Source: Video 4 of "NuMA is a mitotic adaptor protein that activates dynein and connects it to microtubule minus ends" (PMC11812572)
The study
The authors use TIRF microscopy of purified proteins on glass, with no cells, to study how NuMA, dynein, dynactin and Lis1 work with microtubules.

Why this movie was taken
It tests all these components together. Long GMPCPP-stabilised microtubules (dim magenta, Atto647N-tubulin) are fixed to the glass and preincubated with 14 nM human mEGFP-dynein (cyan), 28 nM pig dynactin and 1,000 nM Lis1 (both unlabelled). Short, brighter magenta stabilised microtubules, called "lollipops", polymerised with full-length human mScarlet-NuMA (green), are then added with dynactin and Lis1. The authors use the strongest NuMA signal to tell a lollipop's two ends apart. Overlapping colours can look white. Single merged panel, 30°C, ATP present, no methylcellulose. Scale bar 5 µm. The printed clock runs from 0 to 10 min over 87 frames, about 7 s apart if evenly spaced; the caption's "3.5 fps" does not fit this, so the interval is uncertain.

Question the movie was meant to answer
What do the short microtubules do when they meet the fixed ones, and where are dynein and NuMA meanwhile?

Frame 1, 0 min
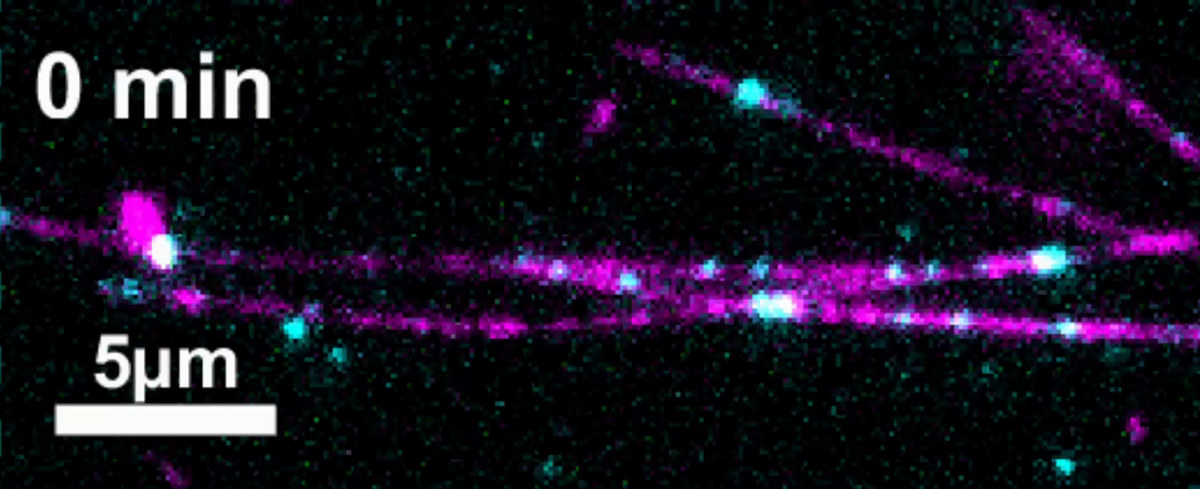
This assay rebuilds, from purified parts, a step thought to help focus spindle poles: one microtubule being hauled along another. Dynein walks toward microtubule minus ends, but mammalian dynein moves processively only once dynactin and an adaptor switch it on, and Lis1 helps that complex assemble. NuMA is a candidate mitotic adaptor. From other work, its N-terminal part engages dynein-dynactin and its C-terminal part binds microtubules, and in cells it gathers at minus ends. A NuMA-capped lollipop could therefore be carried as cargo, NuMA-bearing end first, by dynein stepping along a fixed track.

At the start, dynein already decorates the fixed microtubules as scattered puncta and a few larger clusters, as expected from preincubation; some may be inactive or aggregated. One lollipop has already met a track. It contacts the track by one end, where a compact, saturated spot sits, while the rest of its short shaft projects off at an angle. That spot probably combines NuMA and tubulin with dynein, whose signal fringes it, but NuMA over tubulin alone could also look white, so dynein's presence there is likely rather than proven. The tracks' polarity is unmarked, and a single frame cannot separate motor-driven transport from passive tethering. Directed movement led by this end would favour transport.

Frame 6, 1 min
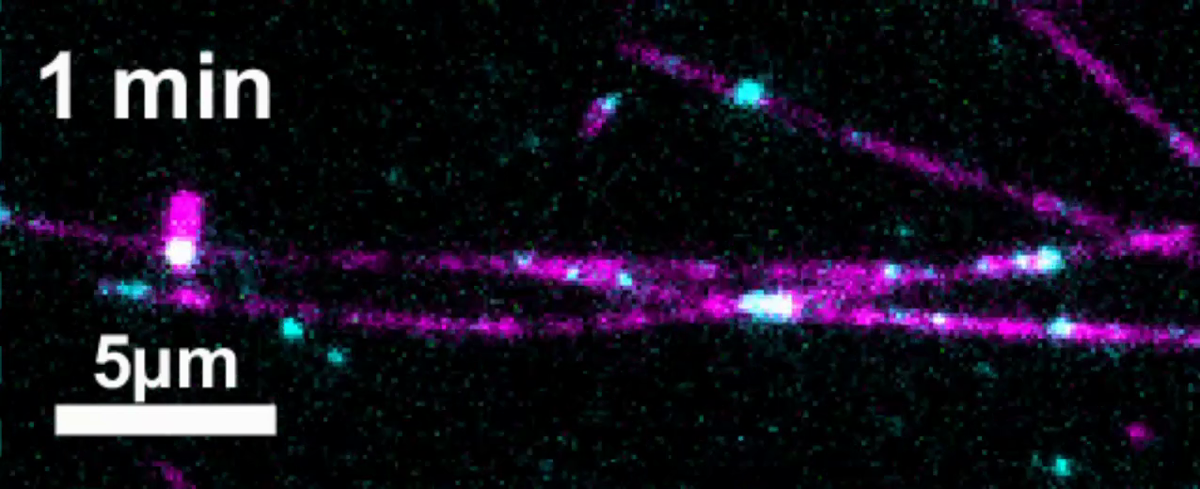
The lollipop stays attached by its NuMA-bearing end, and that end has begun to creep along the track. The bright cap holds its place at first, then advances in small steps toward the region where the tracks cross, about 0.4 µm in all. Meanwhile the shaft swings widely about the cap, from trailing to leaning ahead and then nearly upright. Only the capped end therefore seems to be anchored, through a flexible link, and the swinging is probably thermal.

The one-way drift is consistent with dynein pulling on the cap, but it is too short to rule out a diffusing tether. At roughly 10 nm/s, if frames are evenly spaced, it is far slower than activated dynein in other assays, usually hundreds of nm/s. Few engaged motors, opposing motors or NuMA's own grip on the track could explain this. Most large dynein clusters on the tracks stay put, so much of the bound dynein is probably not walking.

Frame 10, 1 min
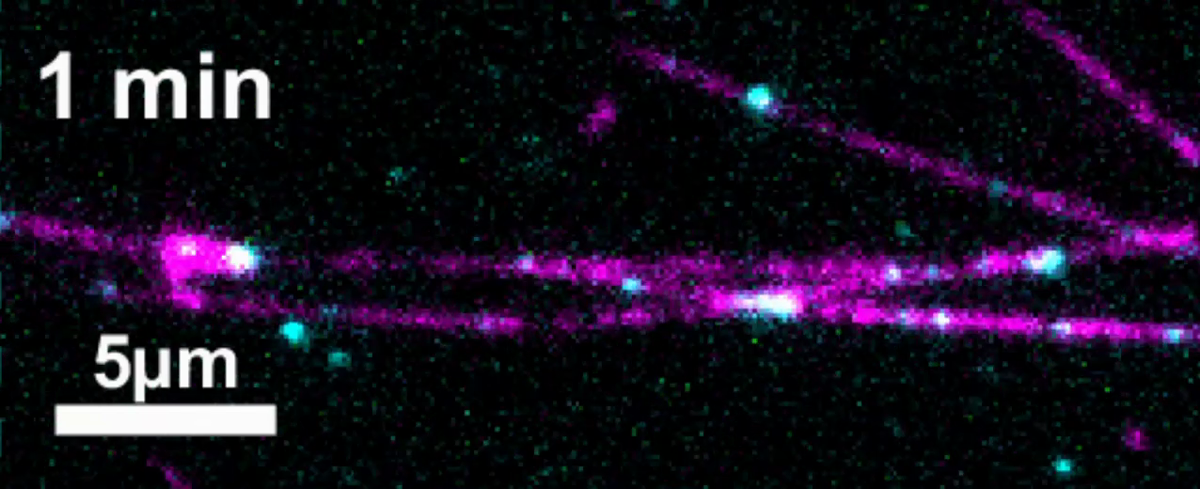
The NuMA-bearing end now pulls the lollipop along the track, which favours dynein-driven transport over a diffusing tether. The capped end first barely moves, with the shaft leaning ahead of it. It then advances about 1.3 µm in the same direction as before, without a visible reversal, while the shaft swings round to trail behind. If frames are evenly spaced, it averages nearly 50 nm/s, several times the earlier creep but still slow for activated dynein. Dynein signal fringes the cap's leading side, where motors linked to NuMA would be expected to pull. More motors engaging, or a resisting attachment letting go, could explain the speed-up.

Bright tubulin now reaches from behind the cap to the neighbouring track, and its rear stays put while the cap moves on. A second short microtubule has probably landed there, its pale spot perhaps a NuMA-bearing end, though a bent or swinging shaft remains possible. Most large dynein clusters still hardly move.

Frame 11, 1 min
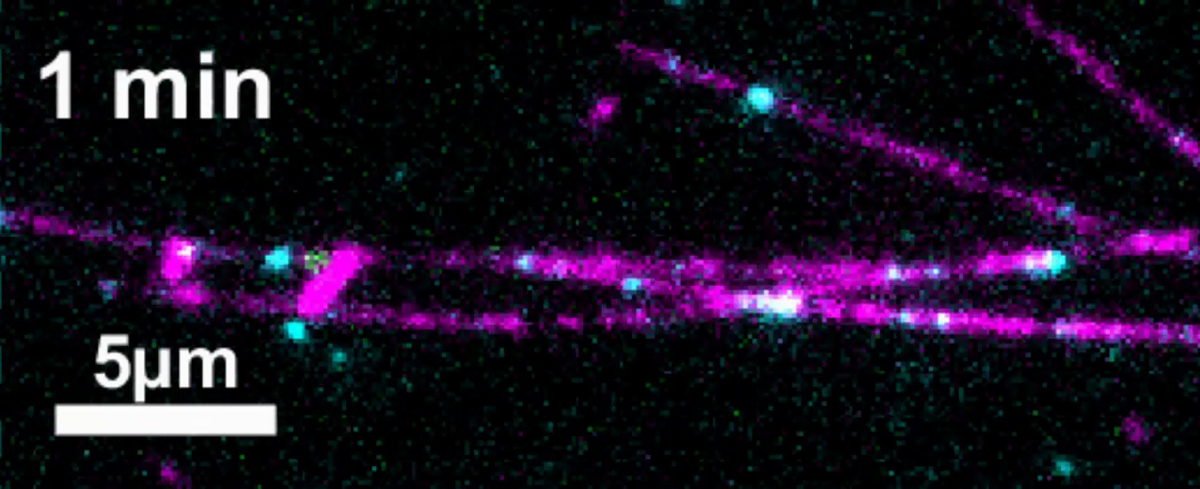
The lollipop has sped up and left the second short microtubule behind, which strengthens the case that dynein hauls it by its NuMA-bearing end. That end has run roughly 1-2.5 µm farther in the same direction, with the shaft slanting back toward the neighbouring track. If only about 7 s passed, it moved at over 100 nm/s, closer to activated dynein in other assays; release from the second microtubule or a drop in opposing attachments could explain this.

The white cap has split into a dynein spot, then a dim NuMA spot, then the leading tubulin end, spaced along the path. The colours were probably exposed one after another while the lollipop moved, so the order need not mean dynein trails NuMA. Dynein and NuMA shedding from the end is the alternative. Either way, the separate dynein spot supports dynein in the original cap.

The second microtubule keeps its pale spot and has not followed, so the earlier doubt about a bent shaft fades.

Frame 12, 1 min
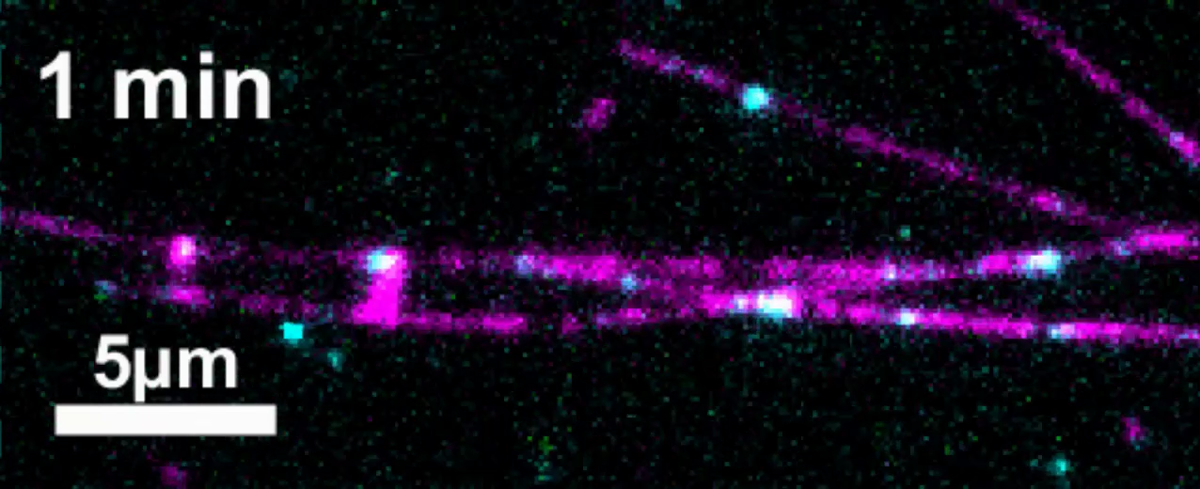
Dynein and NuMA have travelled with the lollipop's leading end, so the earlier split was probably an effect of colours exposed in sequence during a fast run, not shedding. The separate dynein spot is gone from its old place, none is left along the path, and dynein, NuMA and tubulin again overlap in a compact cap. Replacement by a fresh motor cluster is possible but less simple.

The dynein spot has covered about 2.2 µm, roughly 300 nm/s if frames are 7 s apart. That is no longer slow: dynein-dynactin with the adaptor BICD2N averages about 500 nm/s in another assay (PMC4158905). The hauled motors can therefore step at near-normal speed, and the earlier creep needs some added brake. The tubulin tip has gained only roughly 1 µm, so the lollipop had probably slowed when this frame was taken. The free end has swung forward, bringing the shaft nearly upright. It reaches the neighbouring track, where a passing contact could add drag, although its broadened foot may simply be thermal swinging during exposure.

The second short microtubule remains in place with its pale spot and no clear dynein fringe, perhaps lacking enough active dynein.

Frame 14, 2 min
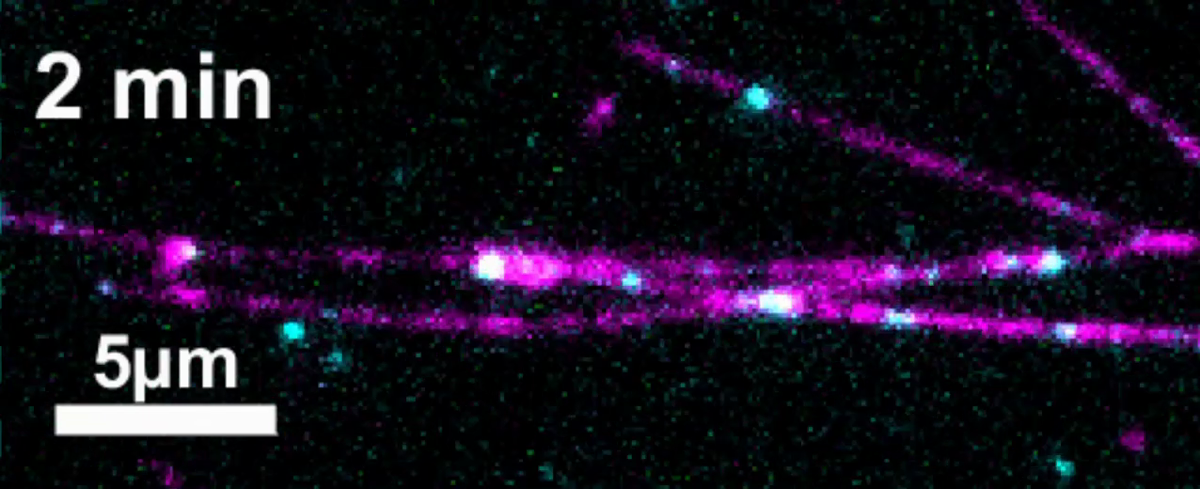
Dynein keeps hauling the lollipop by its NuMA-bearing end, now more slowly than in the fast step just before. The cap gains about 2.4 µm in the same direction, in steps of roughly 1.1 and 1.4 µm. That is about 150 and then 200 nm/s if frames are 7 s apart, against roughly 300 nm/s previously, so the speed varies without a stop. Dynein and NuMA stay together in the cap throughout, as expected if NuMA links the motors to the cargo.

Meanwhile the free end has swung off the neighbouring track, so that contact was passing or weak. The shaft now lies along the track ahead of the cap. The capped end is therefore where the force acts, but it need not lead: here the lollipop is pushed from its rear. If NuMA marks the minus end, this is probably a transient antiparallel alignment. Shaft contacts, or dynein already on the track beneath it, could now influence the motion.

The second microtubule still pivots about its pale spot without net travel.

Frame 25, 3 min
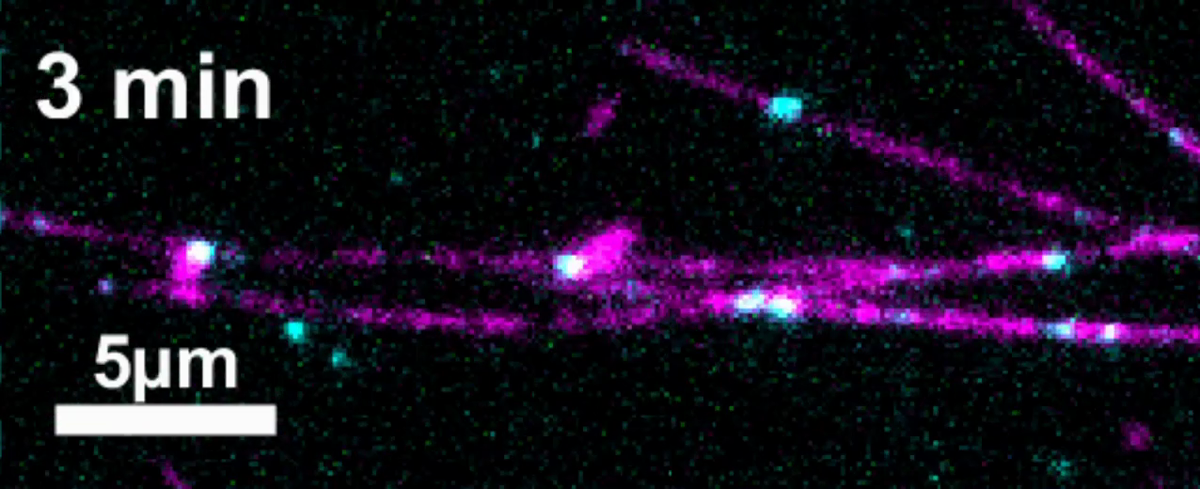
Dynein hauls the first lollipop in bursts. Its NuMA-bearing cap runs about 0.8 µm, nearly stalls for about a minute while keeping its dynein and NuMA, then gains a similar distance in the same direction. During the stall the shaft lies ahead along the track or leans toward its neighbour. The last run comes with the shaft swung up and away, so shaft attachments may have been holding the motors back, though the order of release and movement is not resolved.

The second microtubule now gains dynein, and that dynein arrives by moving along the track. A bright spot appears about 3 µm behind it in one frame and beside it in the next, in the lollipops' direction. If this is one complex, it covered some 2 µm in 7 s, about 300 nm/s, so it was active before reaching the lollipop. It waits next to the NuMA-bearing end for about 20 s, then merges with it. The shaft swings round to trail along its own track, and the end creeps about 0.3 µm before stopping. This fits NuMA capturing dynein, but the shift is small enough to be pivoting.

On the oblique track, a large dynein cluster has also moved roughly 0.7 µm toward the crossing, so some clusters without visible cargo are mobile.

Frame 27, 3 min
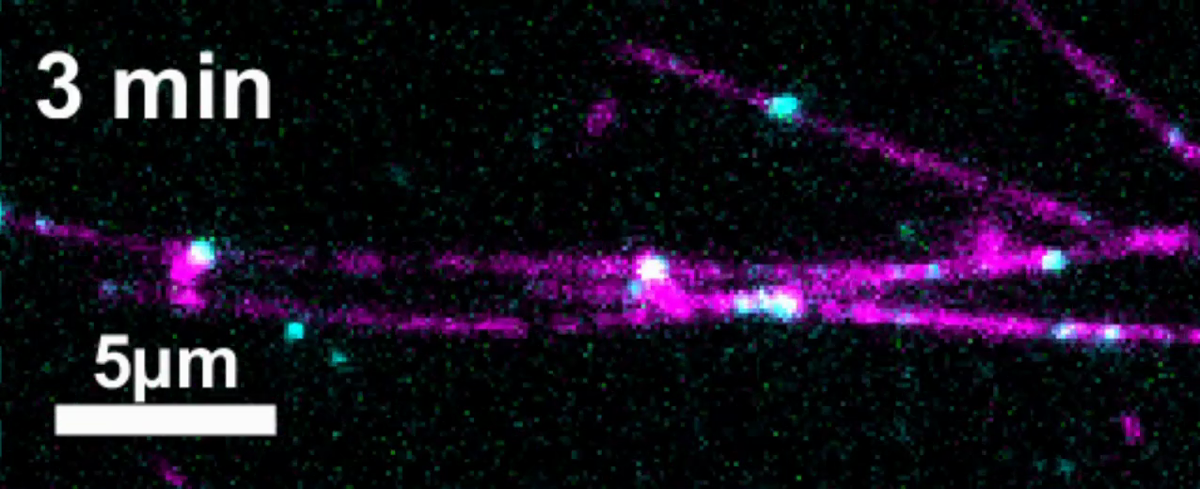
Dynein is again carrying the lollipop without a stall: its NuMA-bearing cap gains about 1.9 µm in two nearly equal advances, in the same direction. That is roughly 130 nm/s if frames are about 7 s apart. The shaft swings from one side of the track to the other and now reaches ahead to the neighbouring track, close to the stationary dynein-rich cluster there. The cap keeps pace while the shaft lies ahead, so a leading shaft alone does not explain the earlier stall. Contact with that cluster could now add drag or a second attachment, but binding is not shown.

The second microtubule keeps its dynein and NuMA yet makes no clear progress, so its earlier creep was probably pivoting. Recruiting dynein may not be enough without active, engaged motors.

Another bright tubulin patch briefly overlies the far track and vanishes, and a fainter one appears near the track crossing. These are probably free short microtubules visiting by diffusion; neither visibly carries a dynein-NuMA cap, and capture is unproven.

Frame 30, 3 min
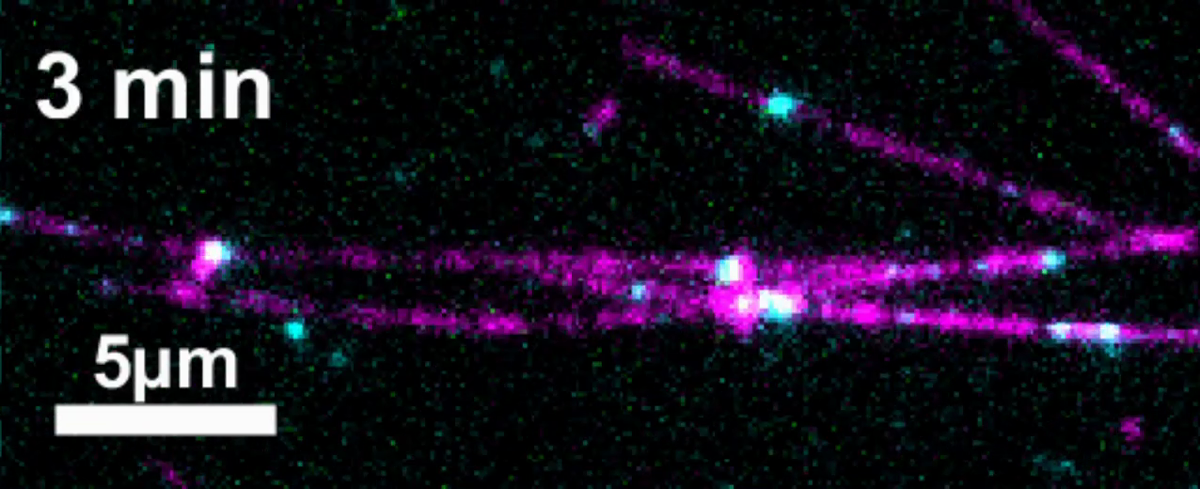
Dynein still carries the lollipop in the same direction but slows as the shaft meets the dynein-rich cluster on the neighbouring track. The NuMA-bearing cap runs about 1.1 µm, then only about 0.3 µm in each of the next two steps, roughly 160 falling to 40-50 nm/s if frames are about 7 s apart. The shaft comes to overlap the near part of that cluster, which whitens without moving, as expected from overlap alone. The slowdown therefore fits drag from a second attachment, perhaps to dynein there, though binding remains unproven. Dynein now sits slightly behind NuMA and tubulin in the cap, probably because the colours are exposed in sequence during movement.

A small dynein spot stays behind as the cap moves off, either shed from it or resident and not picked up.

The second microtubule's NuMA end advances about 0.3 µm in the last two steps, with dynein at its front. Its shaft hangs back toward a bright patch on the neighbouring track, but that patch belongs to the track, having been there from the start, so the far end need not be pinned. Slow pulling and pivoting both remain possible. The tubulin patch near the crossing has gone, supporting a passing visit.

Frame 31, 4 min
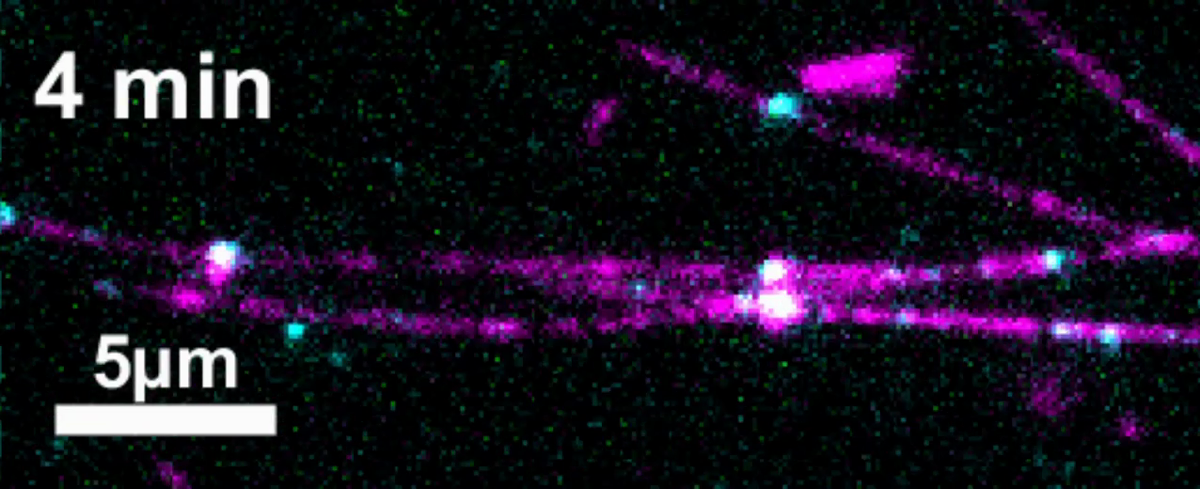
Dynein carries the lollipop forward again, bringing its NuMA-bearing end alongside the dynein-rich cluster on the neighbouring track. The cap gains about 1 µm in the same direction, roughly 140 nm/s if only about 7 s passed, and the shaft moves with it, now bridging straight onto the cluster. Contact there therefore did not stop the motors, which weakens firm binding as the cause of the earlier slowdown; a loose or sliding attachment could still add drag. Dynein, NuMA and tubulin overlap tightly again, suggesting slower movement when this frame was taken. The cluster whitens as tubulin covers it, so NuMA transfer need not be invoked.

The second microtubule's NuMA end moves another 0.1-0.2 µm the same way with its shaft trailing. That makes three small forward steps in a row, so weak pulling is becoming likelier, though pivoting could still explain so short a distance.

A short microtubule without a visible dynein-NuMA cap appears beside the stationary dynein cluster on the oblique track. Its broad outline suggests it was diffusing during exposure, and capture is not shown.

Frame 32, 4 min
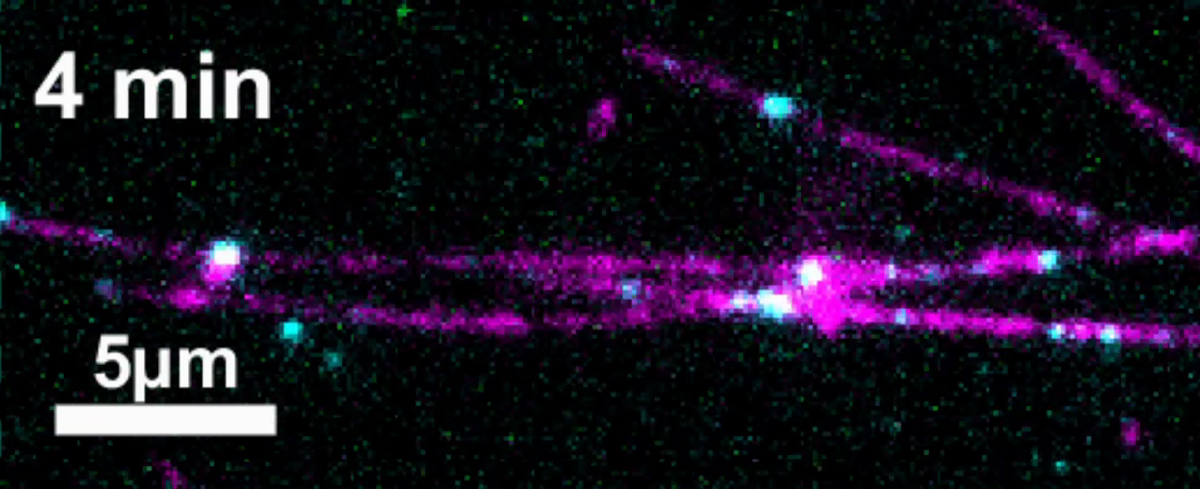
Dynein carries the lollipop past the dynein-rich cluster on the neighbouring track, so any attachment there was weak or short-lived. The NuMA-bearing cap gains about 0.9 µm in the same direction, roughly 120-130 nm/s if only about 7 s passed, close to its previous pace. The shaft moves with it and now meets the neighbouring track beyond the cluster. The cluster stays behind and loses the extra white overlap it had gained, as expected if passing tubulin supplied it. The lollipop neither dragged that dynein along nor visibly picked it up, so the motors moving it are probably those already at the NuMA end. The shaft looks broad at the neighbouring track, probably because it was swinging or sliding during exposure.

The short microtubule beside the oblique track has gone while the dynein cluster there remains, so dynein on a track did not hold it. A faint tubulin haze above the cap may be a microtubule diffusing just off the glass. The second microtubule makes no clear progress.

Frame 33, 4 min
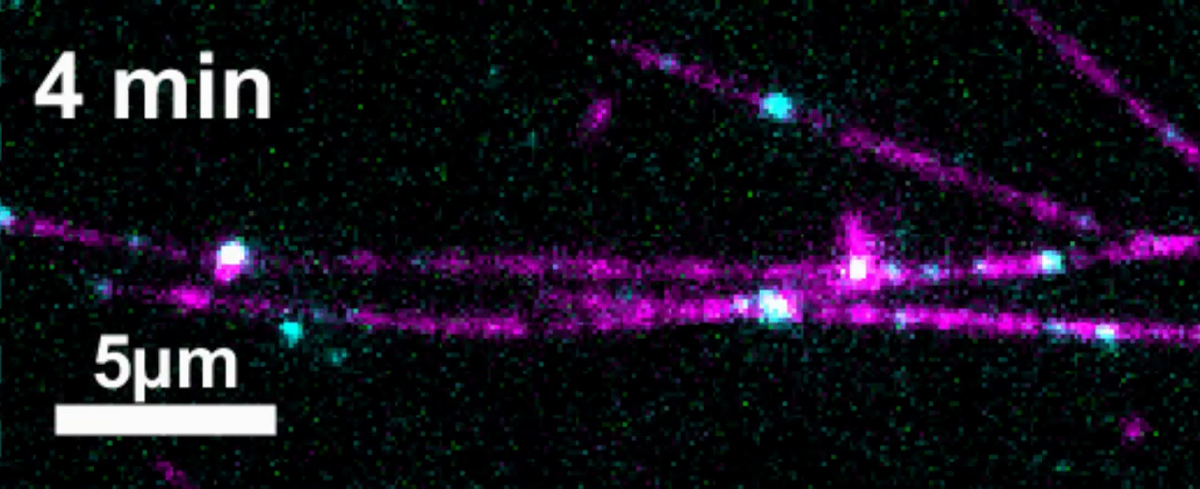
Dynein carries the lollipop onward while its shaft swings free of the neighbouring track, so the attachment there was passing or weak. The NuMA-bearing cap gains about 1.1 µm in the same direction, roughly 150 nm/s if only about 7 s passed. That is close to its pace while the shaft bridged the tracks, so the contact added little drag. Dynein and NuMA stay overlapped in the cap, while the shaft now stands upright on the opposite side, short and blurred, probably swinging or tilting off the glass. The haze above the cap earlier could have been this same shaft in motion rather than another microtubule.

The dynein-rich cluster left behind keeps a white core with the shaft gone, as it had before the shaft arrived. Track tubulin beneath bright dynein, or some NuMA there, could account for it.

The second microtubule's NuMA end gains another 0.4 µm. It has now crept steadily forward for about 0.7 µm with its shaft trailing, which pivoting alone explains poorly, so dynein is probably pulling it slowly. Behind it on the same track, a faint dynein spot without a visible lollipop follows the same way, covering about 0.8 µm in this step, roughly 110 nm/s. Dynein on this track can therefore outpace that lollipop.

